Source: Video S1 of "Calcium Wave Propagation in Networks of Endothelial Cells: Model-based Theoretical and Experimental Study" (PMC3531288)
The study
The authors grow human umbilical vein endothelial cells (HUVEC) on plasma-patterned polystyrene dishes so that they form narrow lines or T shapes, poke chosen cells mechanically, image calcium, and compare the recordings with a reaction-diffusion model.

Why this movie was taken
It is the simplest arrangement, a single straight line of cells about one cell wide (patterned channels 20-30 µm wide), with one cell stimulated once. The large tapered object at the right is the stimulating probe; according to the methods, a 30-gauge syringe needle brought in from the side. Cells are loaded with the calcium dye Fluo-3 AM (green, brighter when cytosolic calcium rises) and kept at 37°C in HBSS without calcium or magnesium. Single panel: phase contrast first, to show cell outlines, then green fluorescence. Images were captured every 1.2 s; no clock or scale bar is visible in the frames supplied, and whether every movie frame is one 1.2 s step is not stated. Mean cell spacing in single chains is about 31 µm.

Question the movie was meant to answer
After one cell is mechanically stimulated, does calcium fluorescence change in that cell or in others along the line, and if so where and when?

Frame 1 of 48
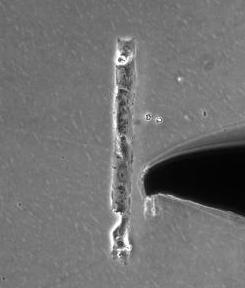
These endothelial cells have spread end to end along an adhesive strip about one cell wide, so most have only two neighbours, and any signal passed by contact must travel up or down the line. In the vessel wall, endothelial cells convert mechanical force into a rise in cytosolic calcium. Known routes are influx through membrane channels and IP3-triggered release from the endoplasmic reticulum. Neighbours can be recruited by IP3 or calcium crossing connexin gap junctions, or by released ATP acting on purinergic receptors. Because this bath lacks added calcium, a sustained response would probably draw mainly on internal stores, although tearing a membrane could also change Fluo-3 signal through dye loss. The experiment asks whether poking one cell changes calcium there and whether its neighbours follow.

For now the chain appears unstimulated: the needle lies beside its lower-middle part, with a clear strip of cell-free substrate still between them. Most cells are flat and spread, with indistinct borders that suggest close apposition but cannot show coupling. Toward the lower end the chain narrows and its edges turn phase-bright, so cells there are probably thicker or partly retracted, perhaps a weaker link. Phase contrast reports shape only, so resting calcium is still unknown.

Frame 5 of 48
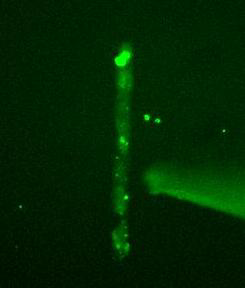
The chain appears to be at rest, its cells holding cytosolic calcium low before any contact. The switch from phase contrast to Fluo-3 gives the first calcium-sensitive view, so the new brightness is a baseline, not a response. Most cells are uniformly dim, and the needle tip is still separated from them. Endothelial cells generally keep resting calcium near 100 nM with ER and plasma-membrane pumps, where Fluo-3 fluoresces weakly. The small bright puncta are probably dye trapped in organelles or vesicles.

The intense signal near the upper end coincides with the rounded, phase-bright body seen earlier. It may be a damaged cell with high calcium, or simply thick, dye-rich material; single-wavelength Fluo-3 cannot separate these. Its distance from the needle and brightness before contact argue against a poke response.

Fluorescence nearly vanishes at the lower constriction, supporting a thin or interrupted link there, though coupling remains untested. The needle's glow is autofluorescence or scattered light, not calcium.

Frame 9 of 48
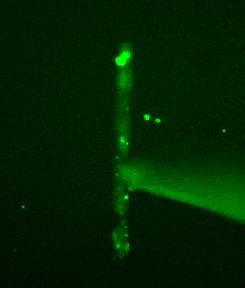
The target cell is at most only just being touched, and no calcium response is yet visible in it or its neighbours. The needle approaches over frames 5 to 8 and overlaps the lower-middle of the chain only in frame 9. Overlap in projection doesn't prove the tip is pressing on the membrane: the cells' puncta stay in place and the chain shows no clear bending. Extra light at the overlap is the needle's own glow, which hides part of the target cell, so an early local rise could be missed there.

The uncovered cells above and below keep Fluo-3 near baseline. Fluid pushed ahead of the needle therefore caused no detectable response, making any later rise easier to attribute to contact. If contact has begun, the cell may be within the usual delay, probably under a second to a few seconds, while channels open or IP3 builds up enough to release ER calcium. Neighbours would need further time for a messenger to reach them.

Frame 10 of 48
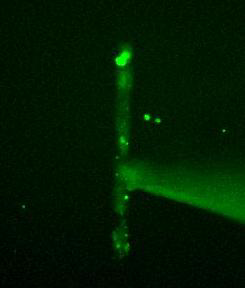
The cells still hold cytosolic calcium near rest: neither the exposed part of the target cell nor its neighbours on either side brighten while the needle stays over the chain. The slight dimming is shared by the needle and background, so it doesn't indicate calcium being pumped out or dye leaking from a torn cell.

The needle hasn't advanced and the puncta beside it keep their positions, so the tip is probably hovering above the cell or touching too lightly to open channels or drive IP3 production. A response still in its latent phase is also possible, since only about 1.2 s would have passed if each frame is one capture. A small rise beneath the needle's glow can't be excluded, but no signal has visibly reached the neighbours.

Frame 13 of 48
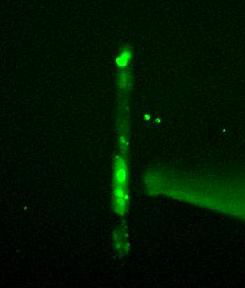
The poked cell has raised its cytosolic calcium sharply, and the response already extends down the chain to the constriction. Nothing clearly changes at frame 11; at frame 12 Fluo-3 brightens within the chain under the tip, beyond the needle's earlier glow, so effective contact probably began about then, while the stretch just below stays at baseline. By frame 13 the needle has pulled back and both stretches are bright, showing that the rise outlasts contact.

The two brightest patches, about one cell spacing apart, are probably the nuclear regions of two cells, and their one-frame order suggests that the upper cell was poked and the lower one recruited; direct touching of both, or a single elongated cell, can't be excluded.

With little calcium outside, IP3-driven release from the ER is the likely main source, though trace influx may have started it: in vibrated HUVEC, EGTA abolished most responses, while blocking phospholipase C or emptying the ER mostly confined them to the stimulated site (PMC3203865). The retained dye argues against a gross membrane tear. The cell above the segment and those beyond the constriction remain near baseline, so the signal has not visibly crossed either boundary yet.

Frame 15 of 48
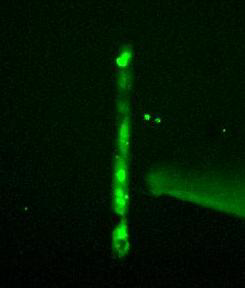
The calcium response is now spreading from the stimulated segment to cells on both sides, after the needle has withdrawn. In frame 14 Fluo-3 begins rising at the near end of the cell above and in a thin process just past the constriction. By frame 15 both neighbouring regions are bright, and a fainter rise has appeared farther up the chain, probably in the next cell. This order fits an outward-moving messenger better than direct touching of these cells.

The constriction does not stop the signal, so my earlier "weak link" idea is weakened. The process near it lights first, suggesting IP3 or calcium entering through gap junctions there, but released ATP could cross the gap too. In either case, recruited cells probably release calcium from their own ER. The first segment dims slightly between its bright patches, perhaps as pumps begin clearing calcium. The rounded body at the upper end shows no clear response.

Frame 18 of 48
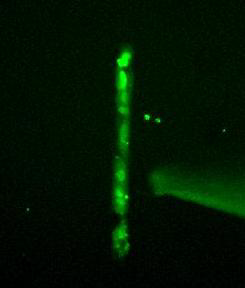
The calcium wave has now run through the two flat cells that separate the first upper neighbour from the rounded body, while the cells that responded first begin to recover. The faint rise noted in frame 15 becomes a strong Fluo-3 signal in the nearer cell in frame 16. By frame 17 that cell is bright to its far end and the uppermost flat cell has begun to respond; by frame 18 the uppermost cell is intense while the nearer one has dimmed. A line across the chain in phase contrast, matched by a step in resting Fluo-3, supports reading these as two cells. This is a moving front, covering very roughly 20 µm/s, or one cell in about 1.6 s, if each frame is 1.2 s.

The response doesn't shrink steadily with distance: it is about fourfold in the nearer cell, as it was beyond the constriction, and still about twofold in the uppermost cell, whose resting signal is brighter. This argues against simple dilution of a messenger from the poked cell. Each cell probably amplifies the signal by releasing its own ER calcium, whether gap junctions or ATP carry the trigger.

Behind the front, the poked segment and its neighbours dim, consistent with pumps clearing cytosolic calcium. The cell below the constriction also turns granular, probably because compartment-trapped dye shows again. The saturated rounded body remains uninformative.

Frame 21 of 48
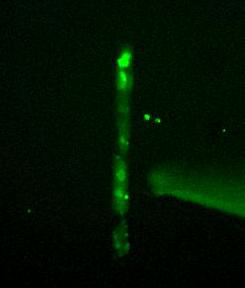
The chain has moved from spreading to recovery: no new region lights up, and the cells are clearing cytosolic calcium, though not in the order they were recruited. The two stretches above the poked segment fade steadily and are close to their dim resting level by frame 21. The cell beyond the constriction also falls back to a dim cytosol with trapped-dye puncta. SERCA and plasma-membrane pumps probably drive this decline as IP3 is degraded; with little calcium outside, influx can do little to prolong the signal.

The poked segment responded first yet stays brighter than these neighbours, its oval patches, probably nuclear regions, still standing out. Direct stimulation may have generated more IP3, or a small membrane injury may be slowing recovery; unequal dye loading or thickness could also contribute. The uppermost flat cell, recruited last, dims only partly, as its late start would predict. The needle's nearly steady glow argues against a general loss of illumination. No second wave appears.

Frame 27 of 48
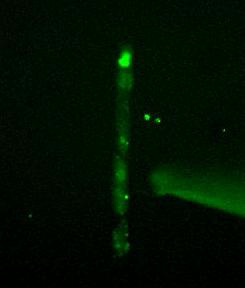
The chain continues to recover, and the far cell, recruited last, now clears its calcium faster than the poked segment. The uppermost flat cell loses its bright core mostly between frames 21 and 25, then levels off at a faint, even glow, so its transient fades within roughly 8 s of its frame 18 peak if each frame is 1.2 s. This is the time course expected of a brief IP3-driven ER release ended by pumping. It settles about 30% below its own pre-contact signal, however, and cells far from the needle were already dimming before the wave reached them, so fading dye or illumination makes up part of the slow decline.

The poked segment recovers more slowly. Its lower oval patch blends into the surrounding cytosol while the upper one persists at nearly twice its pre-contact signal, although this segment has had the longest time to recover. Before contact the upper patch did not stand out, so a brighter resting level doesn't explain it; direct contact may have left more IP3 or slight membrane injury.

No cell fires again. Receptor inactivation, falling IP3 and stores poorly refilled without external calcium could all explain this.

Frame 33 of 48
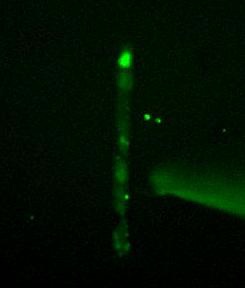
Most of the chain has finished its calcium transient, and only the cell under the former needle contact still stands above its resting signal. The lower half of the poked segment dims further and rejoins the unpoked cells, all of which now sit at roughly half to two-thirds of their pre-contact Fluo-3. That shared shortfall probably reflects fading dye or illumination rather than calcium falling below rest. The upper oval patch, by contrast, remains about 1.6 times its pre-contact signal and declines only as slowly as the shared fade.

Fast clearance followed by a slow tail is what pumps would give as calcium approaches the level where uptake and leak balance, and explains the cells that were recruited. The patch needs something more. Cell thickness or ordinary nuclear dye should have shown there before contact and did not, so residual calcium is the simpler reading, perhaps kept up by leftover IP3 or a slight membrane leak. Dye moved into the nucleus by the poke is an alternative.

Roughly 25 s after contact, if each frame is 1.2 s, no cell has fired again. One poke thus produced a single passing wave, and the retained puncta and cell outlines give no sign of gross lysis.

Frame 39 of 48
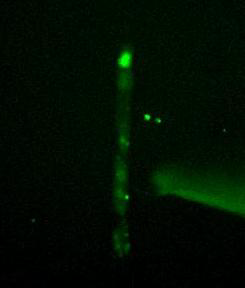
The poked segment raises its calcium again at frame 39, but only locally. Near the middle of the segment, at the upper end of what is probably its lower cell, Fluo-3 jumps by about two-thirds in a single frame after a long smooth decline. The rest of that cell, the upper oval patch and every other cell keep fading slowly, so neither illumination nor needle glow explains the jump.

The needle is clear of the cell, about 32 s after contact if each frame is 1.2 s. A cluster of IP3 receptors may have reopened as the ER refilled, or a small injured site may have leaked. A very faint strand appears to run from near this site to the slowly receding needle, so a late tug on the membrane is also possible; nothing here separates these. The rise stays local, which fits IP3 below the level needed for a cell-wide wave, or receptors still refractory.

Elsewhere the chain is quiet. The upper patch, now less distinct, is still about 1.4 times its pre-contact signal, whereas the unpoked cells stay dim and punctate at roughly half of theirs.

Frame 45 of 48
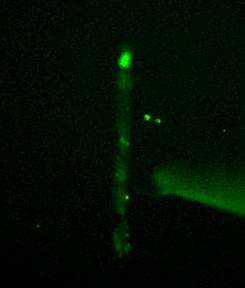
The poked segment clears its second, local calcium rise without passing it on. Fluo-3 at the upper end of its lower cell stays high through frame 40, loses about half of its excess by frame 42, and is only slightly above its earlier level by frame 45, so the episode fades over roughly 6 s if each frame is 1.2 s. Pumps and diffusion into the surrounding cytosol could both remove a release this small.

The neighbouring cells show no matching rise, unlike their response to the poke, so a local release was not enough to recruit even the other part of the same segment. The upper oval patch keeps fading slowly and remains slightly brighter than before contact.

The uppermost flat cell, the intermediate cells and the cell beyond the constriction keep drifting down together from a signal already well below their starting level, as fading dye would give. There is no sign of repeated oscillation or of late lysis in the poked cell. Whether the chain could carry another wave remains untested.

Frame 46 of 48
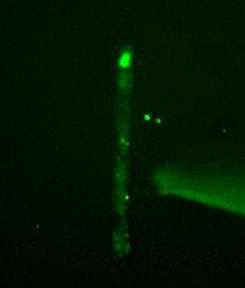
The chain stays at rest over this single step, with no cell raising its calcium again. The slight lift in signal is shared by the cell-free substrate and the needle, so it reflects illumination or image processing rather than calcium release. Against that lift, the poked segment, the cells above it and the cell beyond the constriction keep nearly the same relative Fluo-3 levels, and the trapped-dye puncta hold their positions.

The site of the local rise at frame 39 stays quiet too, so that episode has not begun a rhythm.

A steady, dim cytosol is what a balance between ER leak and pumping would give. Fluo-3 without calibration cannot show that every cell has returned exactly to its original resting calcium, especially as the unpoked cells now read well below their pre-contact signal from fading.

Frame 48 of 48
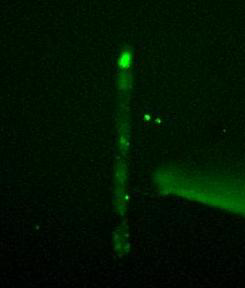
The endothelial cells stay at rest to the end of the recording: none raises its calcium again after the small local episode at frame 39. The upper, directly poked part of the segment keeps the clearest trace of the stimulus. Its oval patch ends about 1.2 times its pre-contact signal, while the unpoked cells end near half of theirs; if all fade alike, calcium there is probably still elevated about 43 s after contact, if each frame is 1.2 s. Dye redistribution could look the same. Trapped-dye puncta still mark the segment and the cell beyond the constriction, so there is no sign of gross dye loss.

For the movie's question, one poke raised calcium first in the touched cell, then along the line on both sides, as a single wave that reached the last flat cell above and faded. Its spread favours release renewed in each cell, but gap-junction transfer and ATP remain unresolved without blockers. The saturated rounded body cannot show whether it was recruited.

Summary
These endothelial cells form a line in which force on one cell becomes a calcium signal passed to others. Before contact, Fluo-3 is dim (frames 5–11). It rises under the needle at frame 12 and, one frame later, in the lower half of the poked segment, probably a second cell. Cells on both sides begin responding at frame 14; the wave enters the last flat cell above at frame 17, and that cell peaks at frame 18. If each frame is 1.2 s, that is very roughly 20 µm/s, or about 1.6 s per cell. With little calcium outside, the source is probably IP3-driven ER release, renewed in each cell, since the distant response is still strong. Clearance, probably by SERCA and plasma-membrane pumps, begins behind the front. Neighbours are nearly at rest by frame 21, the far cell by about frame 25, and the poked segment settles last. A small local rise returns in the poked segment at frame 39 and fades without spreading; no second wave follows through frame 48. Which messenger crosses between cells remains unresolved here. In HUVEC monolayers touched with a glass rod, signals spread to neighbours within seconds even with ATP degraded by apyrase (PMC4036488), so gap junctions can suffice.

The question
Yes. Calcium fluorescence rises in the poked segment and then in cells along the line. The rise begins at frame 12, fills the segment at frame 13, appears on both sides at frames 14–15, and moves upward through frames 16–18. Recovery occupies frames 18–25, with a slow tail to frame 48 and one local, non-spreading rise at frame 39. The movie answers clearly that the signal spreads and then falls. It answers only partly exactly which cell responds when: needle glow hides the first moment, borders are indistinct, and the saturated rounded body cannot be scored. Return to the original resting calcium is also uncertain, because unpoked cells end near half of their pre-contact signal, probably through fading dye or illumination. Seconds depend on one frame being 1.2 s.

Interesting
1. The cell under the needle never fully returns: its bright patch, absent before contact, ends about 1.2 times its starting signal while unpoked cells end near half. Leftover IP3, a small membrane injury or dye moved into the nucleus could explain it. I am confident of the difference, not of the cause. A ratiometric dye with a membrane-impermeant injury marker would help.

2. The signal crosses the narrow constriction, lighting a thin process first (frames 14–15). A fine junctional bridge may suffice, or ATP may cross the gap. Crossing is fairly certain; the route is not. Connexin staining, gap-junction blockers, apyrase and fully separated cells would distinguish them.

3. Calcium jumps again at frame 39 in one part of the poked segment, by about two-thirds, with the needle clear, and fades over roughly 6 s. It may be local ER release, leak at an injured site, or a tug from a faint strand that seems to reach the needle. The rise is clear; its cause is a guess. Repeats with the needle fully removed, and IP3-receptor blockers, would test this.

